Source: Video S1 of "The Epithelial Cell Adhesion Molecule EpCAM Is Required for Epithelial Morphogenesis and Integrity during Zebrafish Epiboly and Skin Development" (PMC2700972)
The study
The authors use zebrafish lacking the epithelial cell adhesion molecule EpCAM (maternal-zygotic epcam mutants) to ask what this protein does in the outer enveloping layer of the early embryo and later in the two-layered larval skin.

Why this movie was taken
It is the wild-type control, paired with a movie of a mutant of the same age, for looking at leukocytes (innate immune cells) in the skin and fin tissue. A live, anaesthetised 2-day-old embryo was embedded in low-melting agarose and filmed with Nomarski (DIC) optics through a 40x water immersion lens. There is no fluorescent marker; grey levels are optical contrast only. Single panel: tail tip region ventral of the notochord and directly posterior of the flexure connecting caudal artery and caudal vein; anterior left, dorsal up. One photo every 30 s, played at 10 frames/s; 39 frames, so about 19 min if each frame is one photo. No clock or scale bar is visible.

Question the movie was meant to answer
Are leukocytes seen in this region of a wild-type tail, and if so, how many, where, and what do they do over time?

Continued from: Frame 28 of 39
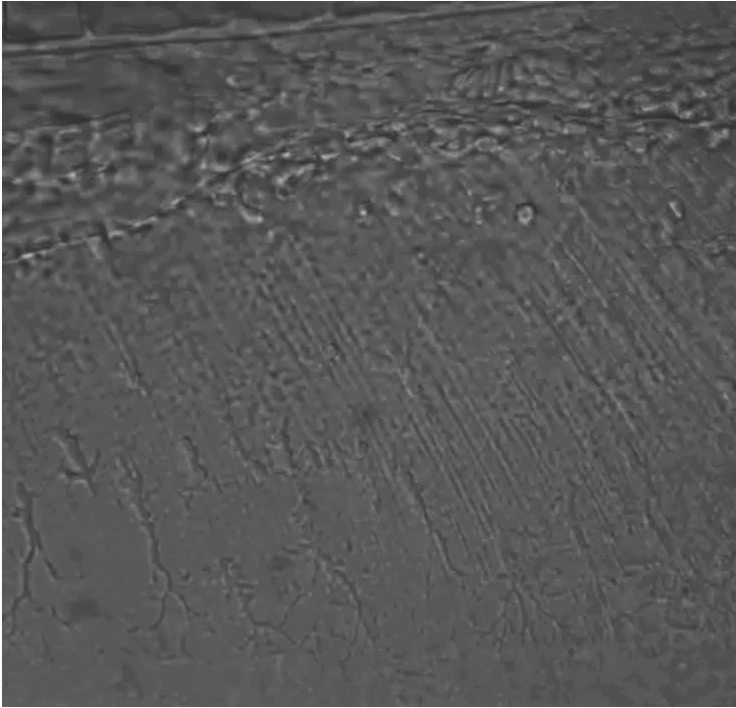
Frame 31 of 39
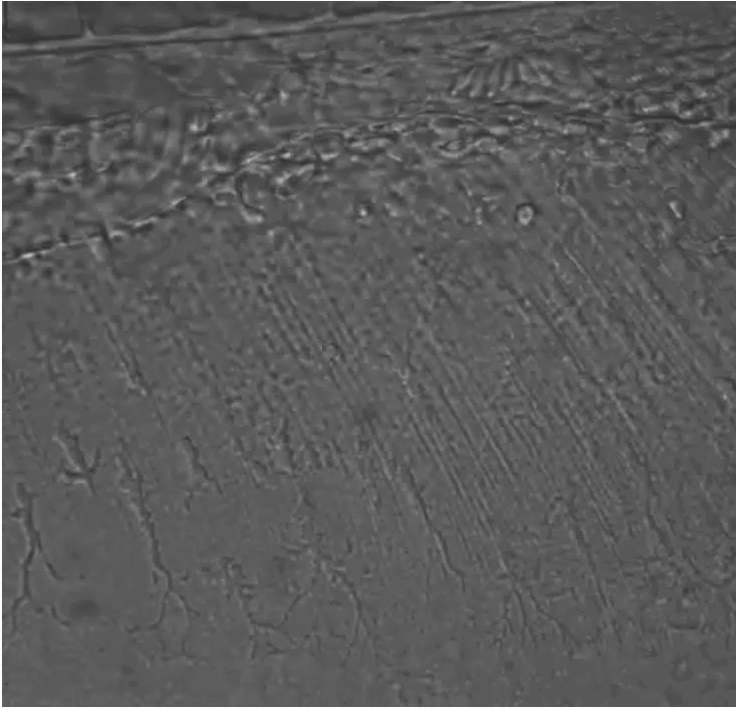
Blood is probably still passing round the artery-to-vein bend in pulses, and one visitor there now looks like part of that traffic. The bright-edged oval outline just posterior to the bend is lost within the first 30 s and does not reappear nearby, too abrupt for the crawling I considered last time. A blood cell carried past, or a cell slipping out of focus, fits better than a leukocyte beside the vessel. The bend then stays blurred until the last step, when the nested contours return along the same path.

The row of slender cells keeps nearly the same packing through these 90 s, its longest pause so far. Cells wedged side by side in a slow channel could stay put until a stronger push arrives.

In the fin, the hook-shaped profile keeps its curved side and bright tip throughout. The boundary remnant, refractile round body and branched mesenchymal cells also stay put. About 15 minutes in, there is still no definite crawling leukocyte and no gathering.

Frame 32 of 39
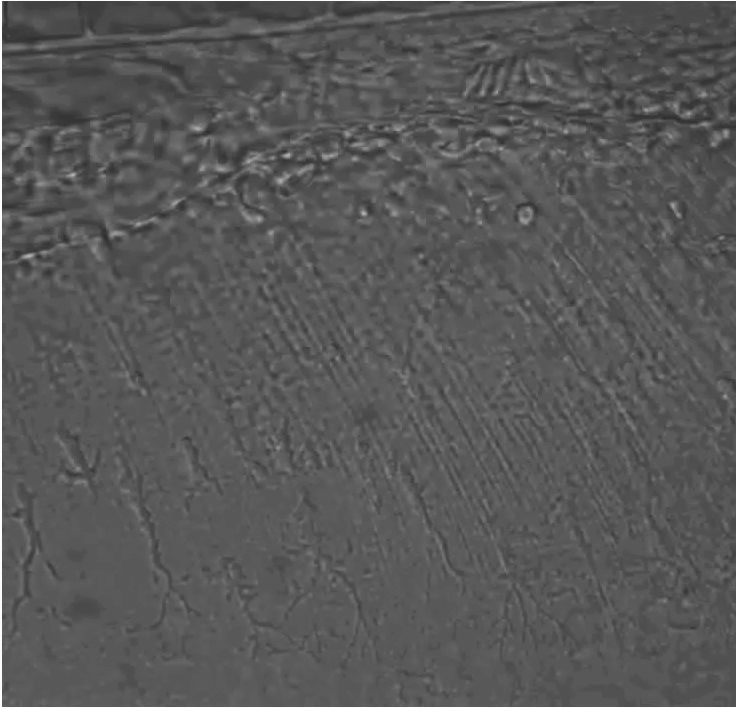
Blood has probably shifted course or phase within the artery-to-vein bend over this 30 s. The nested contours on its posterior side are gone, and broader arcs now lie lower, just inside the body-fin boundary, with flat streaks running anteriorly along it, as blood entering the caudal vein would make. The curved line between notochord and bend is also back in its old place. I said its loss made a fixed arterial wall less likely, but this return suits a wall moving in and out of view, or a recurring flow path.

A low arch now caps the dorsal side of the boundary remnant, where the knob once grew, while the fin-side part has not moved. A lodged leukocyte could be bulging into the body again, but blood streaming past a fixed attachment could draw the same outline, and one photo cannot decide.

The row of slender cells breaks its pause with the most complete re-packing so far, ending as a tight, steep fan while its surroundings stay fixed. A fresh push of blood reaching both sites would explain the coincidence. The hook, refractile round body and mesenchymal cells hold position, so no leukocyte is definitely crawling.

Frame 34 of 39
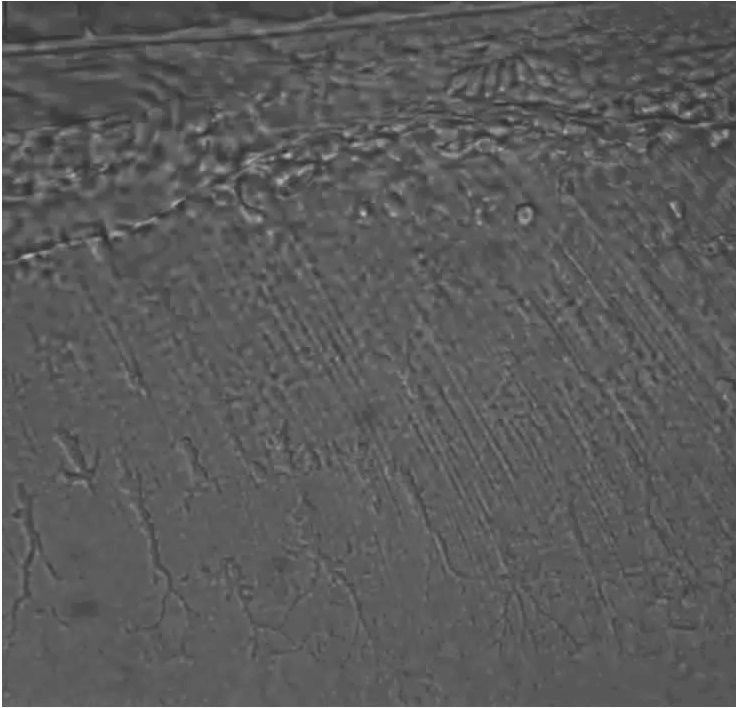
The lodged remnant at the body-fin boundary is probably a fixed attachment or residual material, not a leukocyte bulging into the body as I suggested last time. The low arch over its dorsal side fades within 30 s and is gone by the next photo, while the fin-side part neither grows nor moves, as a cell shifting its volume across the line should make it do. Blood passing along the vein would explain the brief arch.

At the artery-to-vein bend, the lower arcs and the line beside the notochord fade first, then nested contours return on the dorsal-posterior side, consistent with pulsing flow. The row of slender cells re-packs in both steps, its anterior profiles drawing together and then spreading forward again. The tissue around it changes far less, so pooled blood cells being moved remains the likely cause.

A rounded outline becomes slightly clearer posterior to the small body in the proximal fin, without a path of arrival. The hook, refractile round body and mesenchymal cells stay put, so at about 16-17 minutes there is still no definite crawling leukocyte.

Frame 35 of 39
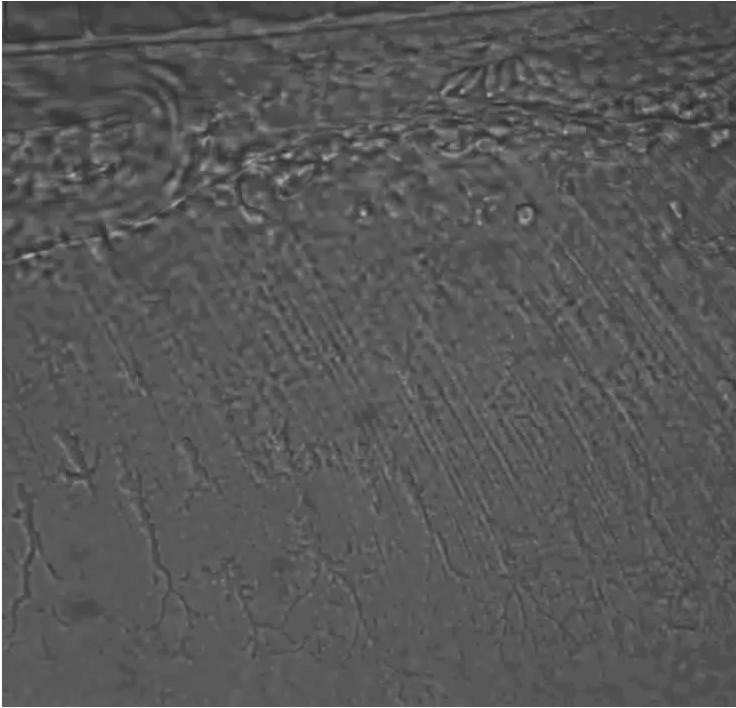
Blood probably now fills the whole turn from caudal artery to caudal vein. The nested contours, confined to the dorsal-posterior side 30 s ago, now run as a continuous arc down the posterior side of the bend almost to the body-fin boundary. Thin streaks continue anteriorly just inside the boundary, where the vein should begin. Smeared columns of fast-moving blood cells would draw such a path, though a vessel wall coming into view could supply part of the arc. The ribbed structure keeps its leaf-like outlines with little change, so the bend again varies largely on its own.

In the fin, the rounded outline posterior to the small body has faded in place, so its return last time was probably contrast rather than an arriving cell. The boundary remnant sends nothing across the line, and the hook, refractile round body and branched mesenchymal cells stay put. About 17 minutes in, there is still no definite crawling leukocyte.

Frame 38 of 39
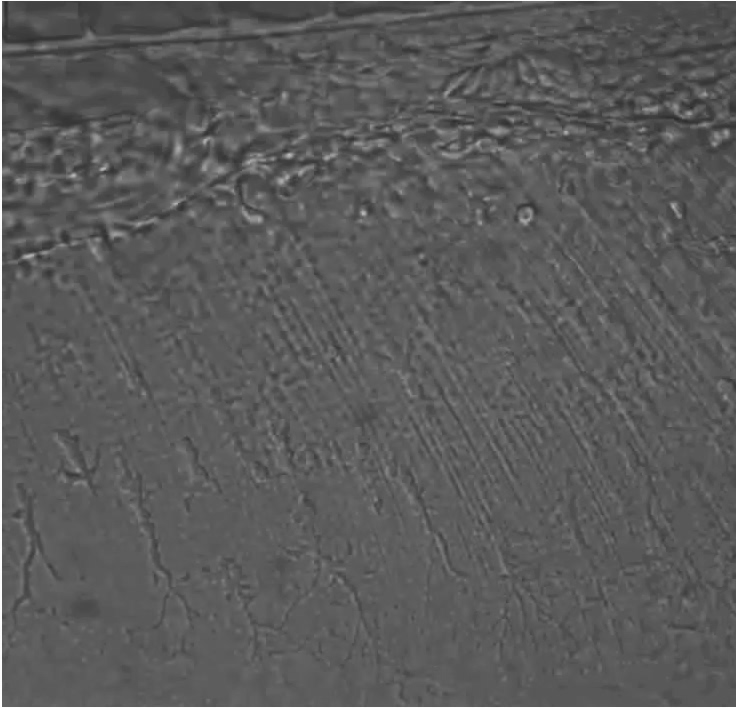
Blood is probably still rounding the artery-to-vein bend in pulses. The continuous arc breaks up within 30 s, oblique streaks then appear just inside the body-fin boundary, along the path into the vein, and by the last photo a short upright streak has returned on the posterior side. The boundary stays sharp throughout, so a fixed vessel wall probably contributed little to that arc. Several rounded cells inside the curve keep their places, as resident haematopoietic tissue between the vessels would.

The slender cells in the row change tilt and spacing again, strongly in the first and last steps, without the row leaving its place. This still fits blood cells pooled in a slow side channel.

In the fin, the boundary remnant, hook, refractile round body and branched mesenchymal cells neither travel nor extend processes. Over about 18.5 minutes I can count no definite crawling leukocyte. The compact cell that changed shape at the boundary early on, and perhaps the smaller body that shrank beside it, remain only weak candidates. This suggests a quiet wild-type fin, although leukocytes outside this focal plane could be missed.

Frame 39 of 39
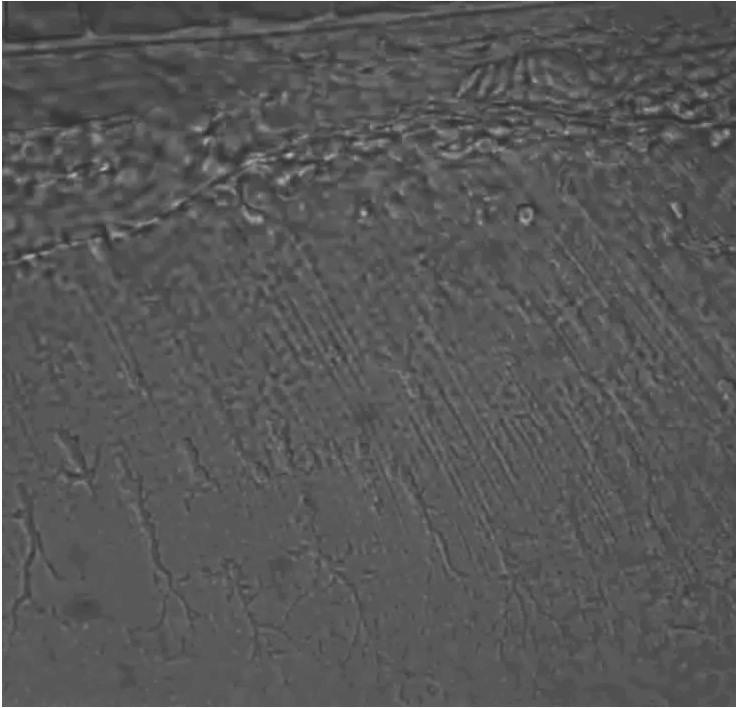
The wild-type fin ends the movie as it began, without a definite crawling leukocyte, and the last 30 s alter only the body side. Blood has probably moved on again at the artery-to-vein bend: the short upright streak on its posterior side is gone and the oblique streaks above the body-fin boundary have softened, leaving blurred rounded outlines, while the boundary stays sharp. The row of slender cells re-packs almost completely in the same step, returning to an even fan, as loosely pooled blood cells still driven by the pulse would.

The boundary remnant, hook, refractile round body and branched mesenchymal cells hold position. Over about 19 minutes no cell has crawled along a traceable path or joined a cluster; the compact cell that changed shape early, and less clearly the body that shrank beside it, remain the only weak candidates. An epidermis with normal EpCAM is therefore probably not drawing immune cells here, so sustained crawling or clustering in the mutant would stand out. One embryo and one focal plane cannot exclude resting or out-of-focus leukocytes, nor show by themselves that EpCAM causes the quiet.

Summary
The tail tip pairs a circulating blood supply with a thin fin fold: two epidermal sheets over matrix, stiffened by actinotrichia-like rods and occupied by branched mesenchymal cells. Blood probably flowed throughout, because the streaks in the artery-to-vein bend kept changing between photos while the tissue beside them kept its detail. The main cellular event in the fin came early. A compact cell beneath the body-fin boundary shrank slightly for about 1.5 minutes, then grew a knob on the body side while its fin side dwindled, leaving a narrow remnant by 3 minutes. A smaller pale body just posterior to it on the boundary shrank over the same minutes. Leukocytes squeezing out of the fin would do this, but so might cells leaving focus. The remnant stayed lodged until 19 minutes. Between notochord and boundary, a row of slender cells, probably pooled red blood cells, re-packed at most 30 s steps without leaving its place. The mesenchymal cells and the refractile round body held position. A small body in the proximal fin rounded up in place by 3 minutes and later faded without travelling.

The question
The movie answers partly. I count no definite leukocyte and one possible one, with a weaker second: the compact cell just below the body-fin boundary, ventral to the vessel loop, and the pale body just posterior to it. The compact cell is present in frames 1-4, spans the boundary as a waisted shape in frames 5-6, and is reduced to a remnant from frame 7 onward (compare frames 1 and 15); the second body is nearly gone by frame 7. Neither route can be followed further. No other cell crawls along a traceable path, and none gather in the fin through frame 39. Measured over 3-minute intervals, no area of the distal wild-type fin changed detectably and at most about 2% of the proximal fin did, whereas about 8-16% of the mutant fin changed, where branched cells visibly crawl. Active leukocytes are therefore rare or absent in this view. Without a marker, and in one focal plane, resting or deeper leukocytes could be missed.

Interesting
First, the compact cell's change could be a leukocyte returning from fin to perivascular tissue or vein, a patrol that ends by leaving, and the neighbouring body may be a second. I hold this with low to moderate confidence. Imaging macrophage and neutrophil reporters (mpeg1, mpx) with a labelled endothelium, in z-stacks, would show identity and destination.

Second, the row of slender cells between notochord and boundary changes tilt and spacing at most steps (frames 3, 13, 26, 32, 36) but pauses at others (frames 8-10, 14-15, 27-31), while tissue immediately around it stays fixed. A focus shift or a fixed organ such as a neuromast does not explain that; flattened red blood cells pooled in a slow or blind side channel of the vessels would, and in the mutant movie single lens-shaped cells drift through the same stretch. I am moderately confident; a very active ruffling macrophage is the main alternative. A red-cell reporter (gata1) with labelled endothelium and fast imaging would test this.

Third, the refractile round body in the proximal fin stays put for 19 minutes without being approached by any visible cell. It might be a specialised skin cell, such as an ionocyte, or a dying cell not yet cleared; my confidence is low. Ionocyte markers, a cell-death dye and longer imaging would separate these.

